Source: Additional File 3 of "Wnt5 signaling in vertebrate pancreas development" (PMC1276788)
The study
The authors use living zebrafish embryos to film how insulin-positive cells behave while the pancreatic islet forms, and use morpholinos (translation-blocking oligonucleotides) to test what the Wnt-5 ligand and the Frizzled-2 (Fz-2) receptor do in it.

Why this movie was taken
It is the fz-2 knockdown movie, to be compared with a separate movie of an uninjected embryo (Additional File 1). A transgenic insulin:GFP embryo was injected with fz-2 morpholino, embedded in low-melting agarose at about the 14-somite stage and filmed on a compound fluorescence microscope. Green is GFP driven by the insulin promoter and marks insulin-positive cells. Single panel; dorsal view, anterior to the left (as stated for the figure panels taken from this movie). The methods give one image per minute for 4–6 h; the figure panels run from the 14-somite stage to 24 hours post-fertilization. A small label at bottom left is not legible here, so exact times are unsure. No scale bar is visible.

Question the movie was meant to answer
How do the number, position and movement of insulin:GFP cells change over time in an embryo injected with fz-2 morpholino?

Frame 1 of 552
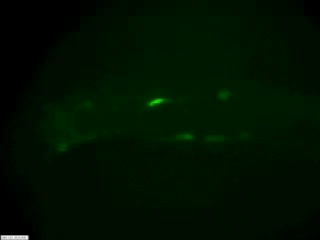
The first β-cells of the zebrafish pancreas are switching on insulin while still apart, before any islet exists. In normal embryos they appear in mid-somite stages as patches on both sides of the midline and compact into one islet by about 24 hours. In the uninjected companion movie this gathering has two parts: the cells migrate actively toward the tail, while their approach to the midline is thought to be mostly passive, carried by convergent extension of the tissue. Wnt-5, usually a non-canonical ligand that steers cell movement rather than fate, is a candidate cue, with Fz-2 as its receptor. The morpholino blocks translation of Fz-2, so the test is whether insulin-positive cells still form, and whether they still move backward and gather.

At the start, insulin transcription is clearly possible with Fz-2 knocked down: GFP marks a few separate sources in two rows that probably flank the midline. One row holds the brightest, elongated source and a dimmer one further posterior; the other holds two elongated sources and a fainter third. Unequal brightness probably reflects different times of insulin onset or different depths, since GFP accumulates. Each source could be one cell or several. The diffuse signal toward the head is probably autofluorescence or out-of-focus light, not β-cells. Scatter alone is not yet a defect, because normal cells also start dispersed; what matters is whether all of them, anterior ones included, end in one cluster.

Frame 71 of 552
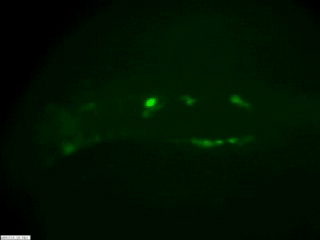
More cells are turning insulin on and changing shape actively, and one row is already sliding toward the tail, but the two rows have not approached each other. Reduced Fz-2 therefore blocks neither differentiation nor protrusive activity, nor this early backward movement. Over about an hour the opposite row shifts back by roughly a cell length more than the small tailward drift of the head signal, and the most posterior first-row source also moves back a little. The brightest cell does not join in: it ends slightly nearer the head. Backward movement is the direction of normal β-cell migration, so the rows are responding unequally.

A new GFP source appears early between the two sources of the first row and keeps changing outline, and a dimmer one emerges on the midline side of the brightest cell. Since GFP lags behind transcription, these are probably cells that switched on insulin earlier, though movement into focus could contribute. The brightest cell rounds up quickly, then stays compact while a thin posterior extension comes and shortens. Mitotic rounding is less likely, because no division follows. The most posterior source stretches backward and slightly toward the midline. In the opposite row, separate sources link into a beaded chain along the body axis. Movement across the midline is missing so far, but it is too early to call that a defect.

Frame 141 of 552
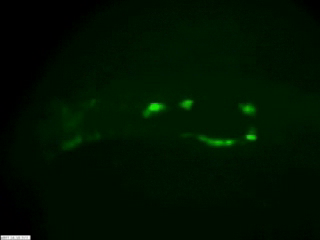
Convergence toward the midline has begun, but unevenly: the most posterior insulin-positive cells lead while the rest lag. The posterior sources of the two rows close roughly a quarter of the gap between them while also shifting backward. Both shorten from elongated shapes into compact ones; the first-row source becomes two-lobed, perhaps two touching cells. Its counterpart brightens and, late in the interval, has a faint GFP signal on its midline side, either a protrusion toward its partner or a dimmer new β-cell.

The beaded chain was not a stable contact, correcting the earlier suggestion: its posterior member separates early and stays apart. The remaining chain keeps changing outline and slides backward, with little medial progress. The brightest cell and its dim companion draw together, and the middle source changes shape repeatedly with little displacement.

Fz-2-depleted cells can therefore still approach the midline, though they may be carried: in the surrounding endoderm, cells narrow toward the midline without being polarised toward it [PMC5450312]. Closing at the posterior end first is not in itself a defect, because the uninjected embryo also closes as a V with trailing anterior cells. The more telling difference is that the two anterior first-row sources do not move back with the others.

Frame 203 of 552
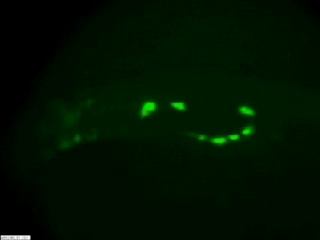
The posterior β-cells keep converging while the anterior ones move the wrong way, toward the head. The gap between the posterior pair narrows by about another quarter, mostly because the opposite-row cell advances medially. The faint GFP ahead of it brightens and merges into the shifted body, favouring a protrusion followed by the cell body over a separate new β-cell. This could be an active step, but tissue convergence may carry the cell, and knockdown may be incomplete.

The chain resolves into distinct compact bodies, its posterior member separating first and edging toward the leader. They now form an arc behind it, with a thin process trailing anteriorly. They could be following through intermittent contacts, or each be responding alone. The row's earlier slide toward the tail has almost stopped.

In the first row, the brightest cell and its brightening companion compact together and shift slightly headward. The middle cell shifts headward much further, about half a cell length and several times the drift of the head signal itself, so embryo movement alone does not explain it. Misdirected migration is plausible, because in the uninjected embryo the β-cells, anterior ones included, advance toward the tail; local tissue stretch is an alternative.

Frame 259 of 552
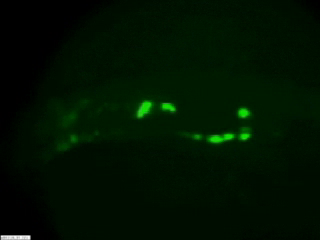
Convergence at the posterior end has stalled, and the β-cells are instead remodelling contacts with neighbours in their own row. The opposite-row leader first stretches back to touch its follower, then elongates across the axis and resolves into a bright body farther from the midline and a dim medial part. The main body has lost ground, while its first-row partner only rounds up. The dim part could be a retained protrusion or a second, weaker β-cell, so the earlier preference for a protrusion is less secure. Behind the leader, the follower now joins the largest chain member instead.

In the first row, the brightest pair briefly extends a point toward the middle cell, then withdraws it as that cell draws closer; the pair ends as one oblique body. The small headward drift of the pair and of the posterior sources is close to that of the head signal, so it is largely embryo movement. The middle cell is different: it travels headward several times as far as the head signal, more than half its own length in about three-quarters of an hour, and so closes on the pair by its own displacement. That is opposite to normal β-cell migration, and could reflect lost direction or attraction to its anterior neighbours.

Motility and contact persist with Fz-2 reduced; sustained medial progress does not, though a temporary pause remains possible.

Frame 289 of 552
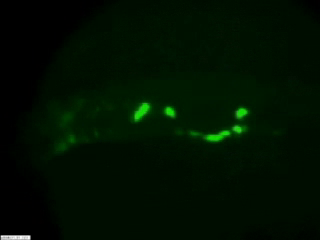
Convergence at the posterior end has resumed, so the stall was a pause, and the gap between Fz-2-depleted β-cells can close again. After a quiet start, the opposite-row leader advances toward the midline and headward, cutting the gap to its first-row partner by about a third. The partner barely moves medially but ends elongated obliquely toward the leader, after a faint signal briefly appears between them, possibly a probing process.

The dim part stays almost in place while the bright body slides alongside it, ending anterior to it. This favours a second, weaker β-cell over the leader's protrusion.

The follower also edges medially, ahead of the largest chain member, still touching it and nearly reaching the leader. Such graded movement fits cells following through contact, though a shared cue would look similar.

Anteriorly, the middle cell reverses its headward course: it shortens, shifts medially and backward, and separates again from the bright pair. A cell that moves one way and then the other is motile but poorly persistent. The bright pair lengthens obliquely toward the midline but remains isolated. In the uninjected embryo anterior cells also trail, yet they keep advancing toward the tail, so lagging matters less than the lack of steady backward progress.

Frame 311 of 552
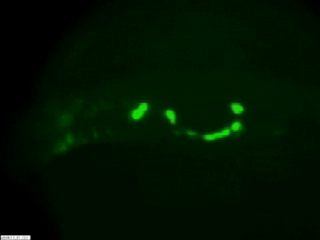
The anterior β-cells are starting to engage the midline: the middle first-row cell, which earlier travelled headward and then turned back, gradually stretches medially and backward. By the end it has a tapered process aimed at the faint anterior end of the opposite row's chain, without visibly touching it. An oriented extension like this suggests that directional sensing persists with Fz-2 reduced, although whether the body will follow is open.

At the posterior end, the leader edges medially, rounds up and joins its follower, while the follower and largest chain member straighten into an almost continuous strand. This strengthens the case for contact-linked movement. The gap to the first-row partner does not close, however, because the partner reorients and shifts slightly away, beyond the small headward drift of the embryo. Its oblique elongation toward the leader was therefore transient.

The dim part beside the leader fades, through retraction, overlap or loss of focus, so its identity as a second cell is again uncertain. The bright anterior pair remains isolated, its midline-side lobe thickening.

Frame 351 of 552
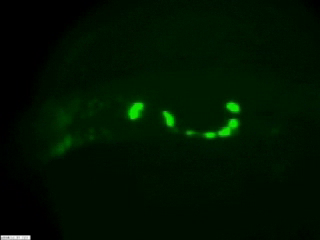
The middle first-row β-cell is now moving, not just probing, which settles last interval's question. Its thick part shifts medially and backward into the former process, leaving the narrow end on the headward side: protrusion, then body translocation. A faint GFP process still extends toward the anterior end of the opposite row's chain, so oriented migration persists despite Fz-2 knockdown.

The posterior strand was a transient stretched state. It resolves into a compact largest member and a broader follower joined by a narrow neck, and the follower then presses against the leader. Allowing for the embryo's headward drift, both bodies shift backward toward the leader. A thin link also persists between the largest member and the faint anterior source, so cells may be pulling or guiding each other through contacts, though a shared cue remains possible.

The leader and its first-row partner hardly close their gap, despite the partner's changing shape. The bright anterior pair's two lobes compact, but it remains isolated. The cells are forming an arc, not yet an islet.

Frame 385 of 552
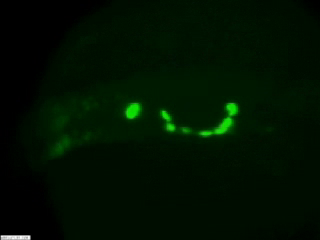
The two rows of β-cells have now met at the posterior end, so cells can bridge the midline gap despite Fz-2 knockdown. The first-row partner, which had hung back, bends toward the leader and meets it through a narrow GFP bridge that lasts to the end, although contact at this resolution could be overlap. It closes the gap mainly by changing shape rather than moving its whole body. Leader and follower merge into an oblique strand, again joined to the largest chain member.

The middle cell fills its former process, then pinches into a narrow headward part and a compact medial part near the faint anterior source. It may be one dumbbell-shaped migrating cell, but two previously overlapping cells or a division are possible, so "one cell" is now uncertain.

The arc is nearly continuous but hardly shorter from head to tail: cells are linking without compacting. The bright anterior pair rounds into one oval body and stays isolated.

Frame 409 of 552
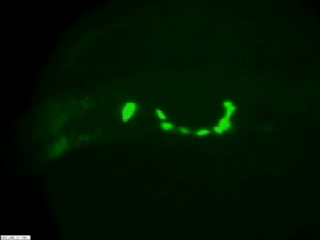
The posterior β-cells are consolidating their contact across the midline. The narrow bridge between the first-row partner and the leader widens within the first half of the interval, and the two then form a continuous column. A join that thickens and lasts makes real adhesion more likely than chance overlap, though fused GFP cannot prove it. The partner stays active, narrowing into a hook with a headward lobe, while leader and follower bunch into a broader, irregular mass: local compaction despite Fz-2 knockdown.

That compaction does not spread. The largest chain member loosens from the follower, and the anterior sources drift headward slightly more than the posterior ones, so the arc is no shorter.

The middle cell's two parts separate further and behave differently: the headward part slims, while the medial part lengthens toward the faint source. This favours two cells, probably overlapping before, although division is not excluded. The isolated bright pair tapers medially, perhaps beginning a protrusion, but its body has not followed.

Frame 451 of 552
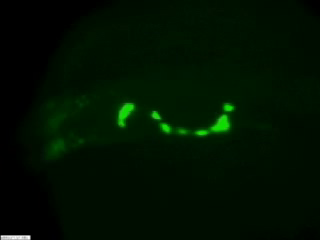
The posterior β-cells are compacting into a tighter group, but the bridge across the midline breaks. The column first narrows just below the first-row partner's headward lobe. The stretch nearer the leader is then absorbed into the leader–follower mass, which becomes a broad wedge, while the outer lobe rounds up as a separate source. The partner was therefore probably at least two cells, one joining the cluster and one losing contact, although retraction of a leader process is possible. The earlier case for lasting adhesion across this whole column was too strong. The largest chain member regains a thin link to the mass, so these contacts form and break repeatedly.

Anteriorly, the bright pair extends its medial taper, which swells into a small lobe, but most of the body stays put. The middle cell's headward part shortens and rounds, still apart from the pair. With Fz-2 reduced, cells keep probing and cluster locally, yet the arc remains just as long.

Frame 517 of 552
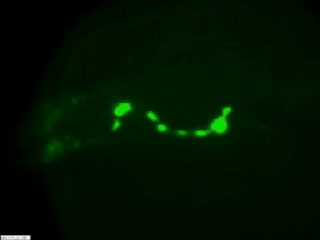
The posterior β-cells are rounding into a compact cluster, while the anterior group comes apart instead of joining it. The leader–follower wedge becomes a rounded mass late in the interval. The outer first-row source moves medially, elongates toward it and regains a narrow GFP bridge. Contact across the midline is therefore renewed, and adhesion and local compaction probably still work with Fz-2 reduced. The largest chain member broadly joins the mass, then draws back to a thin neck, so recruitment remains incomplete.

Anteriorly, the bright pair's medial lobe narrows at its base and separates, while the main body compacts away from it. The lobe keeps its GFP and does not retract, so the earlier “protrusion” was more likely a cell, perhaps the original companion; division is less likely but not excluded. It makes little further medial progress. The middle cell's headward part lengthens toward its medial neighbour, but the arc does not shorten: local clustering is not becoming one islet.

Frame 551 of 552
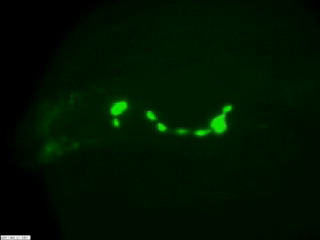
The movie ends with β-cells joined at the posterior end but no single islet, and little changes in this last stretch. The rounded mass draws out into a pear shape toward the outer first-row source, while their bridge thins to a narrow neck as that source tilts away. The contact is probably under tension or being remodelled. The largest chain member keeps its thin link without being drawn in.

Anteriorly, the bright body slides headward with the head signal, the middle cells shift less and the posterior mass hardly moves. This graded stretch fits axis elongation better than misdirected migration, and it slightly lengthens the arc. The separated lobe shortens into a small round body and moves no nearer the midline chain.

With Fz-2 reduced, insulin onset, motility and local adhesion therefore persist, while gathering along the body axis fails within the filmed period. The uninjected embryo ends very differently: its rows move steadily toward the tail, anterior stragglers join last, and the array shortens by about half into one compact cluster. What this embryo lacks is therefore chiefly sustained backward movement of its anterior cells, rather than contact across the midline. Impaired directional persistence is a plausible cause. Simple delay looks less likely, since the arc never began to shorten, but later imaging, more embryos and morpholino controls are needed.

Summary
Zebrafish β-cells switch on insulin while scattered in two rows, then normally migrate toward the tail, meet at the midline and compact into one islet. Wnt-5, probably acting through Fz-2, is a candidate guide for this gathering. The clock's digits are illegible, but the rhythm of their changes suggests one hour every 72 frames, so the movie probably covers about 7.7 h at roughly 50 s per frame, matching 14 somites to about 24 hours.

With Fz-2 reduced, about five GFP sources are present at frame 1, and more brighten or resolve by frame 203 (about 2.8 h). The opposite row slides tailward by about frame 141 (2 h), then stops. The posterior gap narrows from after frame 71, stalls near frame 259 and narrows again by frame 289. The middle first-row cell travels headward over frames 141–259, then turns back and, around frames 289–351, sends a process medially with its body following. The rows meet posteriorly by frame 385 (5.3 h); this bridge broadens, breaks by frame 451 and re-forms by frame 517, while neighbouring cells compact into a rounded mass. By frame 551 that mass, a chain of separate bodies and an isolated anterior pair still form an arc, not an islet.

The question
The movie answers this clearly for the injected embryo, but only partly for Fz-2 function. Resolvable insulin:GFP sources rise from about five (frame 1) to about eight (frame 551), although overlap and display saturation prevent a true cell count. Cells remain motile, and the array narrows across the midline, most strongly posteriorly (frames 203, 311, 409). It never shortens from head to tail: it lengthens up to frame 141 and by about another 10% by frame 551, partly by stretch. In the uninjected movie the array instead moves tailward relative to the head signal, closes posterior end first, and shortens by about half into one cluster as anterior stragglers join. Posterior-first closure is therefore normal; the difference is the missing sustained backward movement, above all of anterior cells. This is one embryo of each kind, so assigning it to Fz-2 still requires more embryos and controls for delay, incomplete knockdown and morpholino side effects.

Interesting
1. β-cells repeatedly link and separate in a chain (frames 203, 311, 409, 551). Contacts might transmit pulling or guidance, or cells might share a cue; later-forming zebrafish islet cells do move along narrow connections [PMC5818004]. Confidence: high for changing GFP links, low for mechanism. Test with membrane and cadherin reporters, and ablate one chain member.

2. Anterior cells fail to follow the posterior ones. The middle cell moves headward about five times as far as the head signal over frames 141–259, then reverses, which suggests its own poorly directed movement; the bright anterior body later drifts headward largely with the head signal, which fits axis elongation. Confidence: high for the pattern, moderate for separating the two causes. Test by tracking β-cells relative to labelled endoderm and somites in knockdown and control embryos.

3. A small GFP-positive lobe separates from the anterior body (frames 451–517) and remains distinct at frame 551. It could be a previously overlapping cell separating, a division product or a cell fragment. Confidence: high for separation of the GFP, low for origin. Test with nuclear and membrane labels in confocal stacks.

